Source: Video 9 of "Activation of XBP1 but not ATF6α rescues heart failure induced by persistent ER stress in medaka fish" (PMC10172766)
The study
The authors knock out AXER, a gene encoding an ATP/ADP exchanger in the ER membrane, in medaka fish, to burden the fish with lasting ER stress from fertilization. They then examine development and the heart, and test whether constitutively active forms of two unfolded protein response factors, XBP1 and ATF6α, change the outcome.

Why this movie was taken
It belongs to a set of ten recordings of the caudal vein above the yolk, one per day from 5 to 9 days post-fertilization (dpf), in AXER +/+ and AXER −/− medaka. By its place in the set this one is AXER −/− at 8 dpf; the age is taken from the file order and is not printed in the frames. Single panel, colour transmitted-light view on a stereomicroscope, with no fluorescent marker; the authors use red blood cells to follow flow. Medaka normally hatch at 7 dpf. Scale bar 75 µm. No clock is printed and the frame interval is not given.

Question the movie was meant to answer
What is the state of blood flow in the caudal vein of an AXER −/− medaka at this age?

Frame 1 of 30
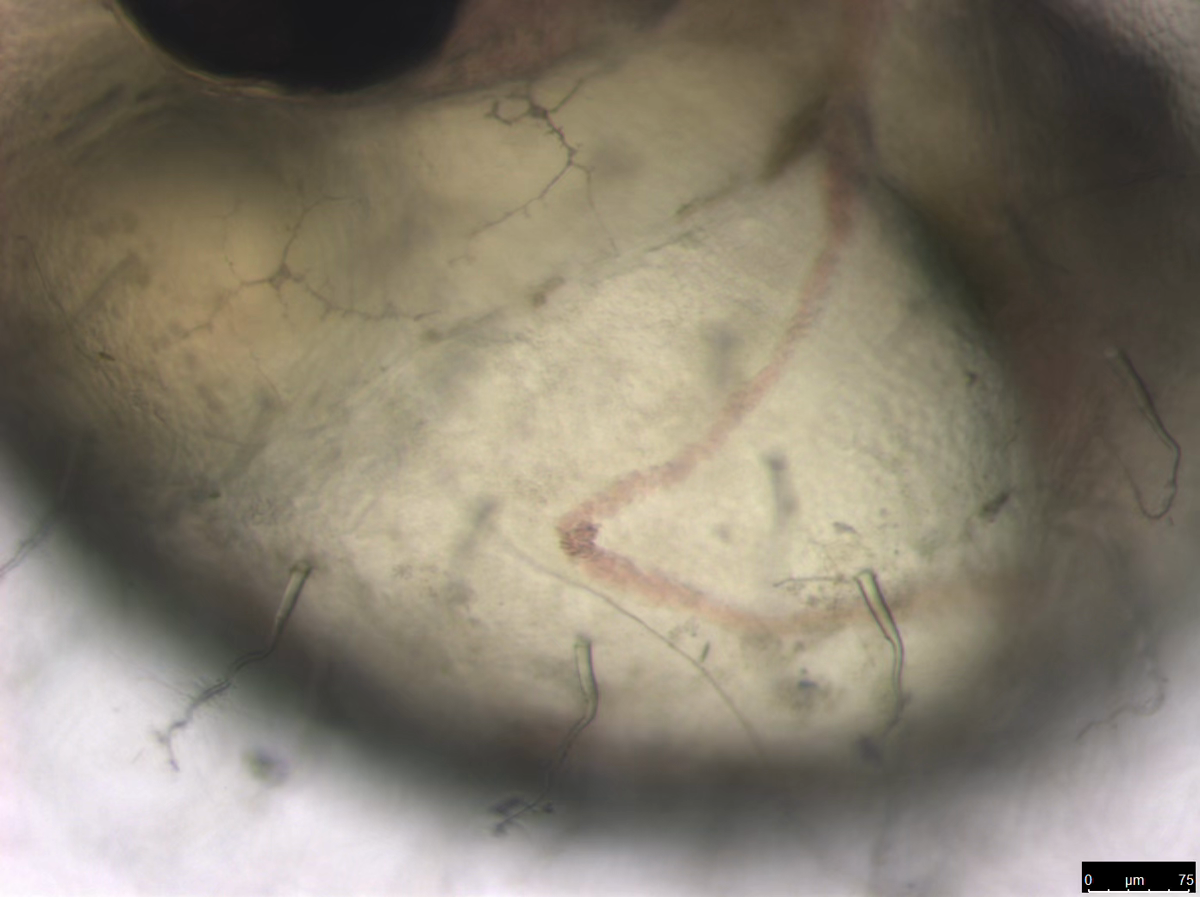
The vein crossing the yolk is filled with red blood cells, so this AXER −/− embryo has made haemoglobin and has a vessel that holds blood; whether the blood is moving cannot be judged from one frame. In medaka, this vein normally returns blood from the tail over the yolk surface to the inflow end of the heart beneath the head, so its flow reports on the heart's pumping and on whether the path is open. AXER exchanges cytosolic ATP for ADP across the ER membrane. Without it, chaperones such as BiP probably run short of ATP, and misfolded proteins burden secretory and cardiac cells alike.

The embryo still lies inside its chorion, whose attached filaments project around the edge, although medaka normally hatch at 7 dpf; if the assigned age of 8 dpf is right, hatching is late. The pigmented eye and branched melanophores show that differentiation has advanced. The red column is continuous and turns sharply over the yolk. At that bend the cells look denser and grainier, while the limbs look smooth. That could mean crowding or slowing there, or simply sharper focus or a vessel running toward the viewer. Displacement of the red cells in later frames should separate flow from stasis.

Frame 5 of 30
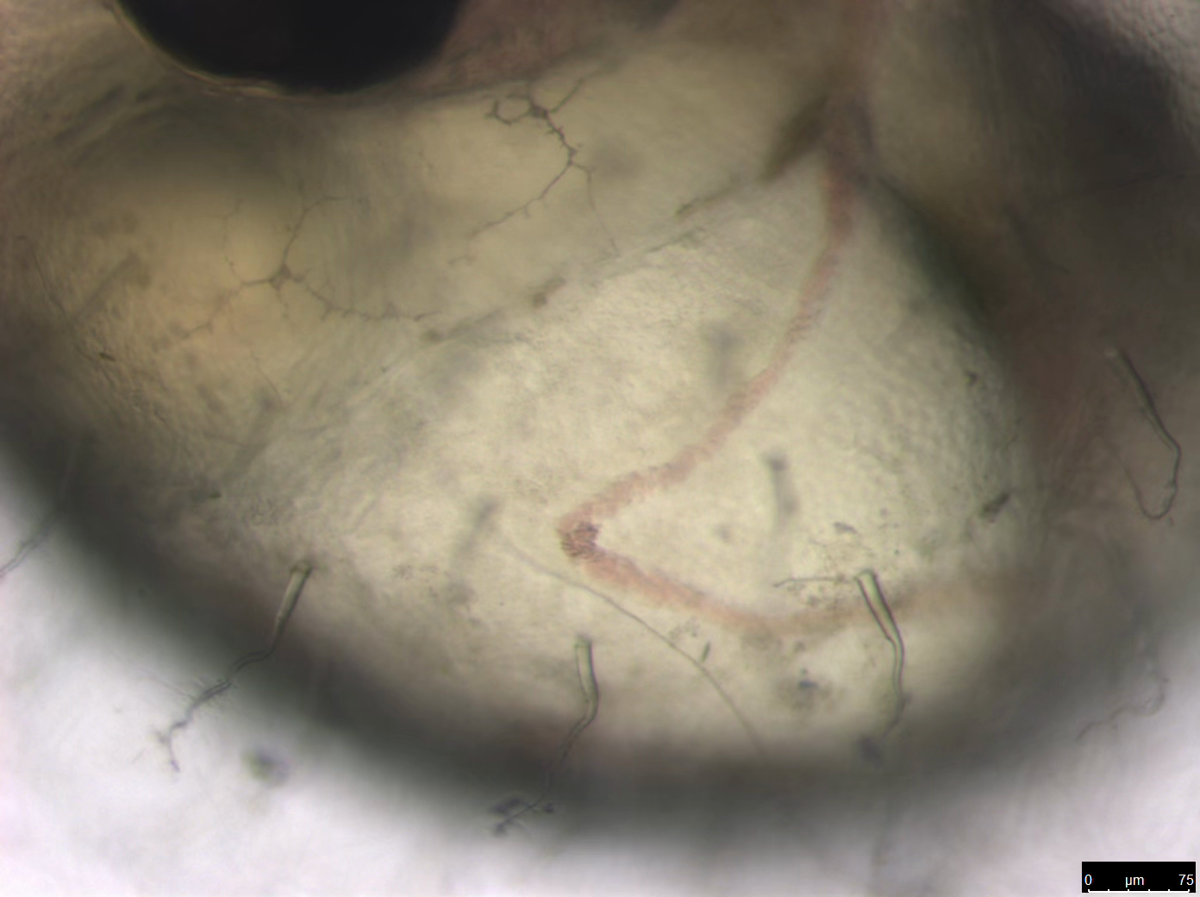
The red cells are creeping along the vein, extremely slowly. The column's fine grain keeps its pattern from frame to frame while it slides about 1 to 1.5 µm over these four steps, relative to the melanophores and yolk surface. It moves from the dark wedge of tissue at the corner of the yolk toward the bend, and in the limb beyond the bend it moves on in the same sense. At the bend itself the dense cells advance less, by under 1 µm. Because the same grain persists, cells are not being replaced between frames, so this is not fast flow hidden in a packed column. The corner end probably lies on the body side, as in the +/+ embryos, which would make this forward flow, but the far end leaves the field before reaching the heart.

Between eye and yolk, soft shading brightens, dims and brightens again beneath fixed melanophores. That repeated change in one deep patch suggests a beating heart or the fluid around it, although no chamber outline is visible.

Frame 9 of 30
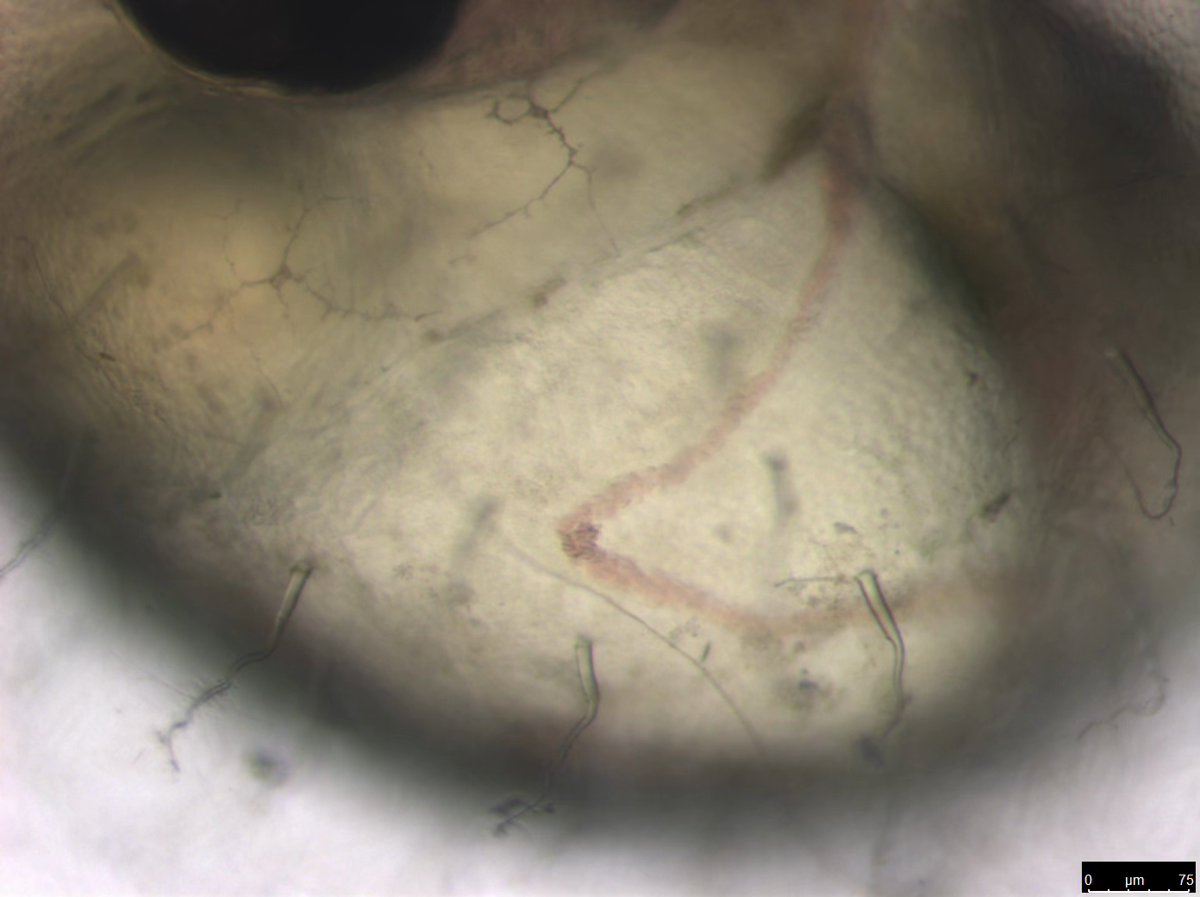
The blood keeps creeping the same way: the grain of the limb between the corner and the bend slides about another 1 to 1.5 µm toward the bend over four steps, and the limb beyond it carries grain onward by about 1 µm. The vein stays filled and equally wide. The dense cells at the bend also shift slightly, so they are slow rather than held. Travel is less there than in the limb upstream, perhaps because the vessel turns or runs in depth, where movement toward the viewer is not seen.

The shading between eye and yolk again dims and brightens while the overlying melanophores stay fixed, and a strip along the yolk's border changes in the opposite sense. Such a localized, repeating change fits a heart still beating weakly, moving the pericardial wall or fluid with it. The change is only about one per cent of the brightness, so stroke size cannot be judged. This broad, pale space could be a fluid-swollen pericardial cavity. In other fish embryos such swelling often accompanies poor cardiac output, but no comparison of its size is made here.

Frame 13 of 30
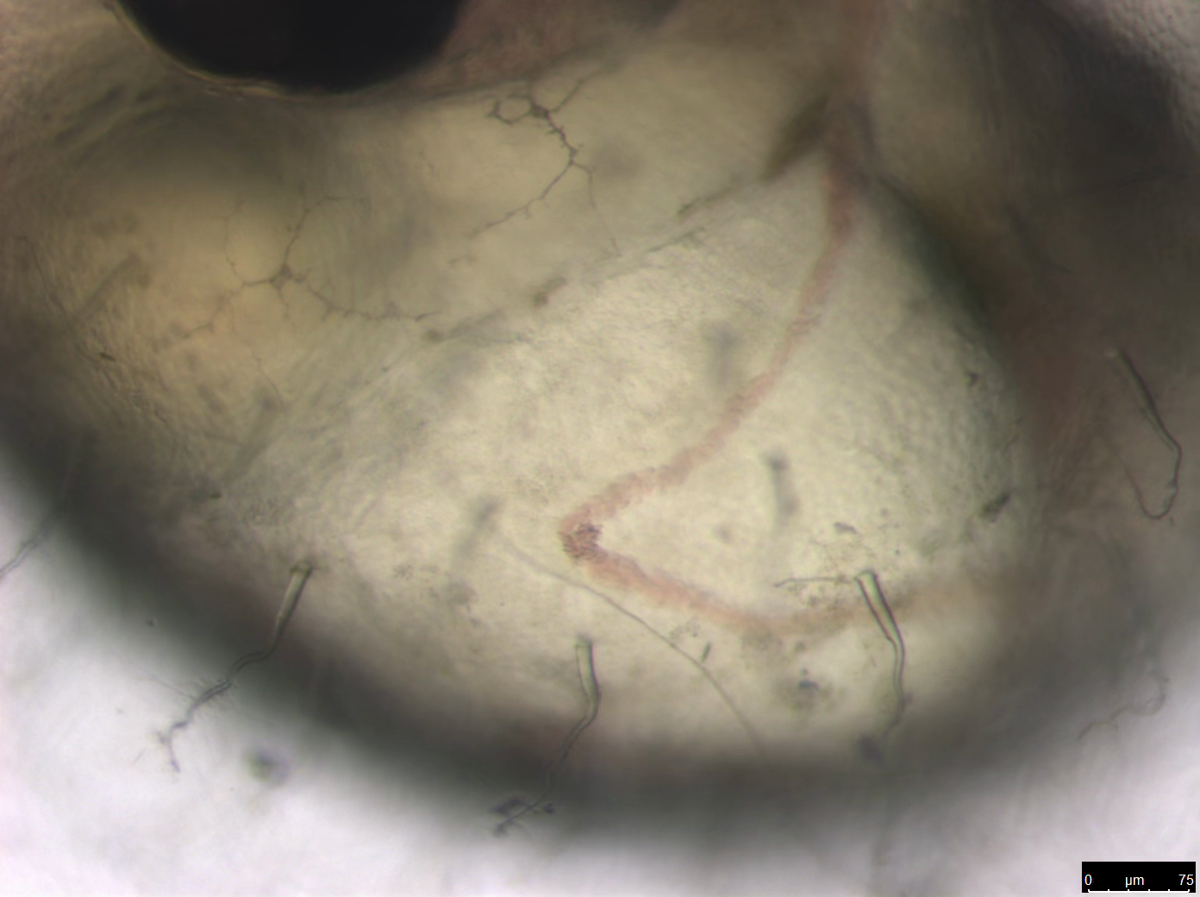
The red cells still move, sliding roughly 2 µm toward the bend in the upstream limb and less than 1 µm beyond it over these four steps. The creep is slow but in one direction along the whole visible vein, so the path here is open enough for cells to pass and there is no sign of back-and-forth sloshing. The vein stays filled and equally wide on both sides of the bend, which also gives no sign of a local plug. A weak driving pressure or a high resistance elsewhere could both produce such slow passage.

Between eye and yolk the shading continues its repeating rise and fall under fixed melanophores, so the probable heartbeat persists. The red cells do not advance in matching pulses that can be resolved. Either each beat ejects very little, or its pressure is lost before it reaches this vein; weak pumping because of AXER loss would be one explanation, but remains a guess.

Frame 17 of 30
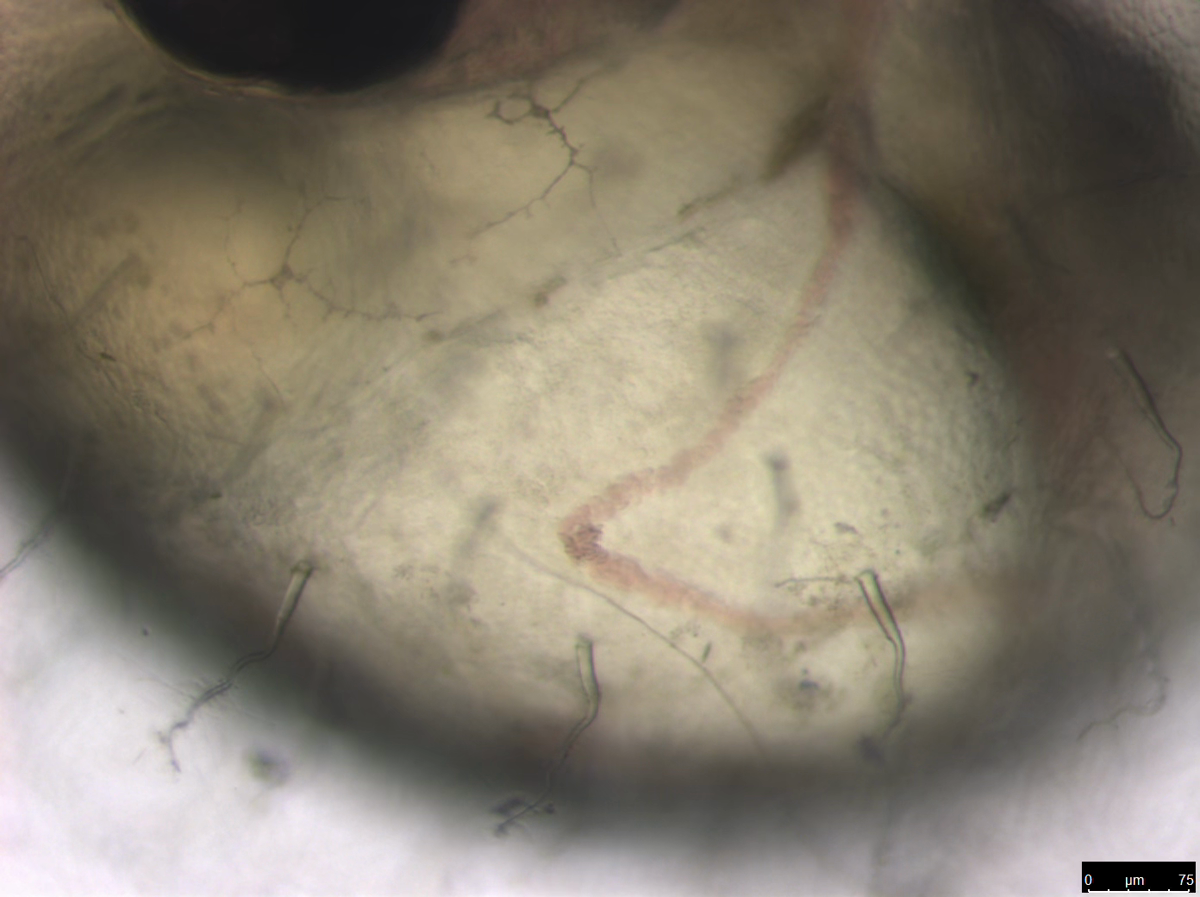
Blood transport continues at the same creeping pace, about 2 µm toward the bend over four steps in the upstream limb and about 1 µm beyond it. The fine grain beside the bend travels along the vessel rather than merely changing in place. The cells have kept their neighbours closely enough for the same marks to be recognized since the start, as expected of a packed column sliding very slowly. The vein does not visibly widen and narrow with a pulse.

The probable heartbeat between eye and yolk continues: the shading dims, brightens over two frames and dims again, although the fine folds over it keep their place. A surface fold that stays put is therefore no evidence against a moving chamber beneath it. The heart of this AXER −/− embryo seems to keep its rhythm while the vein moves blood hardly at all, so rhythm and output appear to be poorly matched. Neither stroke volume nor pressure can be read here.

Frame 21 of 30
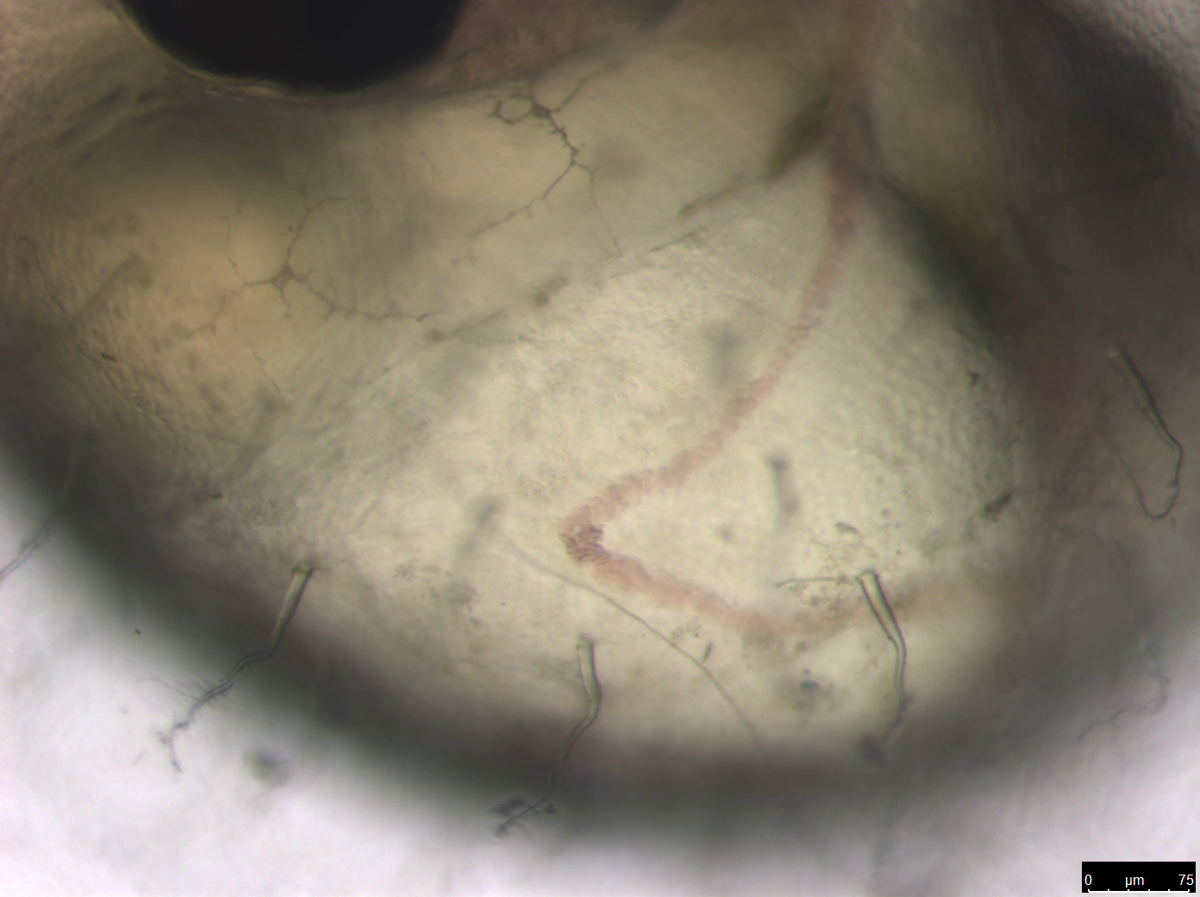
The red cells creep on, by nearly 2 µm toward the bend in the upstream limb and about 1.5 µm in the limb beyond it. Since frame 1, marks in the upstream limb have travelled about 8 µm, probably close to one red cell's length, and those at the bend about 3 µm. The changes in mottling are therefore real cell movement, at some 0.3 to 0.5 µm per frame in the upstream limb. Very slow flow, not complete arrest and not hidden fast flow, describes this vein.

Between eye and yolk the shading brightens and dims once more. By now it has repeated about three times in every ten frames, with the strip along the yolk border changing in the opposite sense, which fits a heart contracting regularly. The true rate is unknown, because the frame interval is not given and sparse sampling could make a faster beat look slower. Whether loss of AXER has weakened each contraction cannot be read from this shading.

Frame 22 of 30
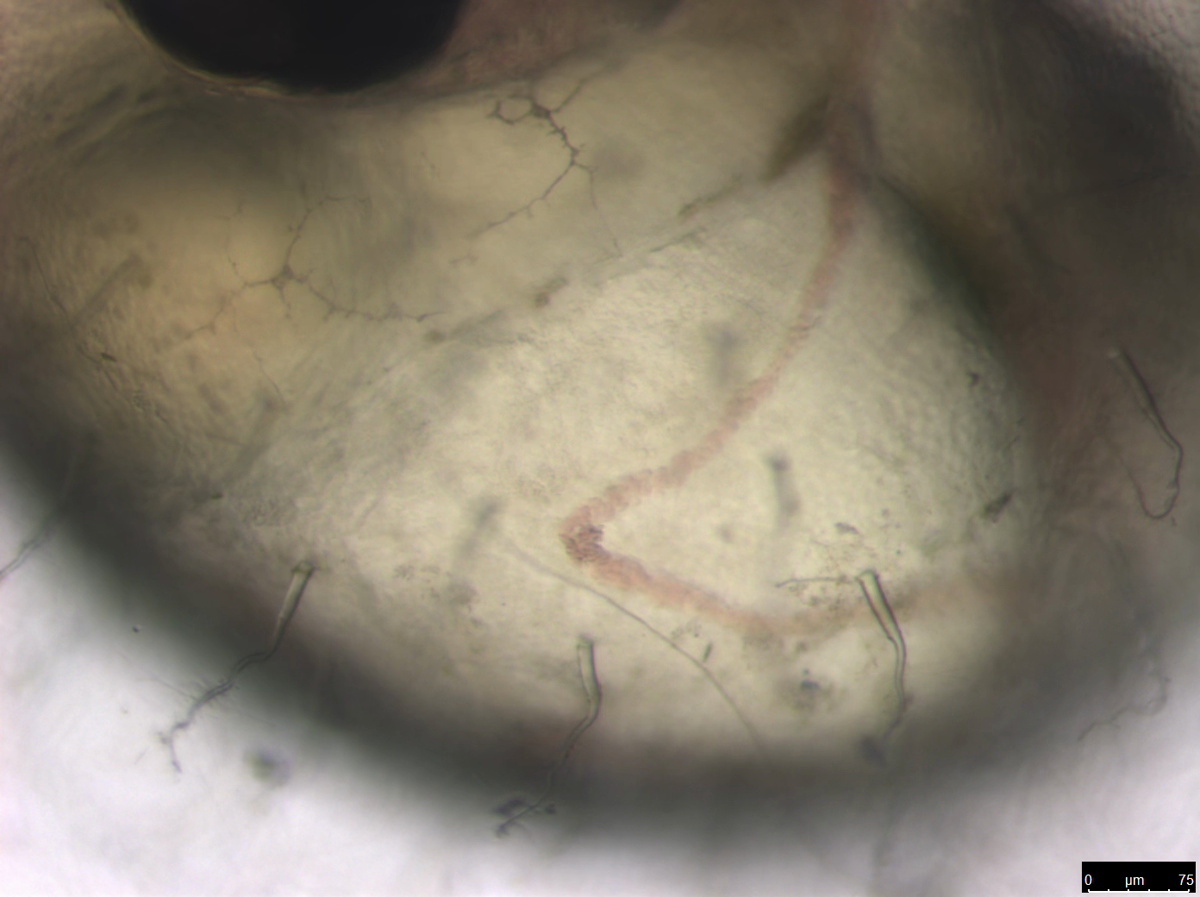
The blood moves only about 0.2 to 0.3 µm in this single step, close to the limit of what can be seen, and in the same direction as before. The grain of the column is practically unchanged between these neighbouring frames. Fast exchange of similar-looking cells would scramble that grain, so it can be excluded at this spacing. The vein stays filled and equally wide.

Between eye and yolk, the patch of shading brightens and the fine curved folds beside the lower melanophore stand out slightly more, while the melanophores themselves stay fixed. This falls in step with the earlier repeating rise and fall, so it is most likely another beat of the heart or the pericardial fluid it moves. No chamber wall is resolved. The embryo thus shows a continuing rhythm beside almost motionless venous blood.

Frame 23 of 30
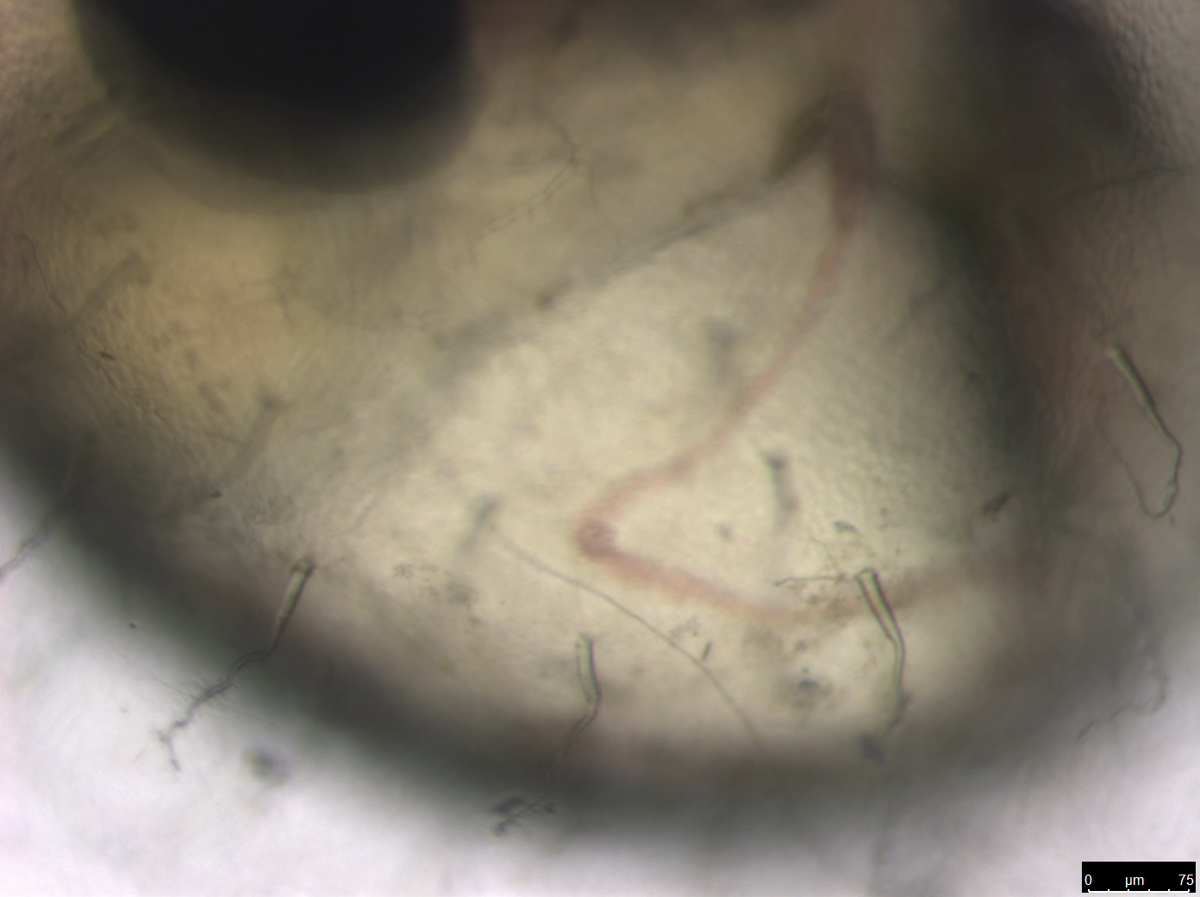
The embryo moves inside its chorion, most likely through a brief contraction of its body muscles. The eye swings several tens of micrometres toward the yolk, the melanophores beside it fade from focus, and the tissue at the opposite edge of the yolk shifts too. The chorion's filaments keep their place and sharpness, so this is neither stage drift nor refocusing. This AXER −/− embryo is therefore probably alive, with working muscle and perhaps nerve, although an outside push cannot be excluded from two frames.

The vein is carried along: its bend moves about 9 µm and its blood column looks smoother and narrower, yet stays unbroken. The dense, grainy cells at the bend lose their texture as the yolk surface blurs, so that graininess depends largely on focus and does not by itself mean crowding. Body movement can squeeze blood along veins, but red-cell flow cannot be separated from the shift here.

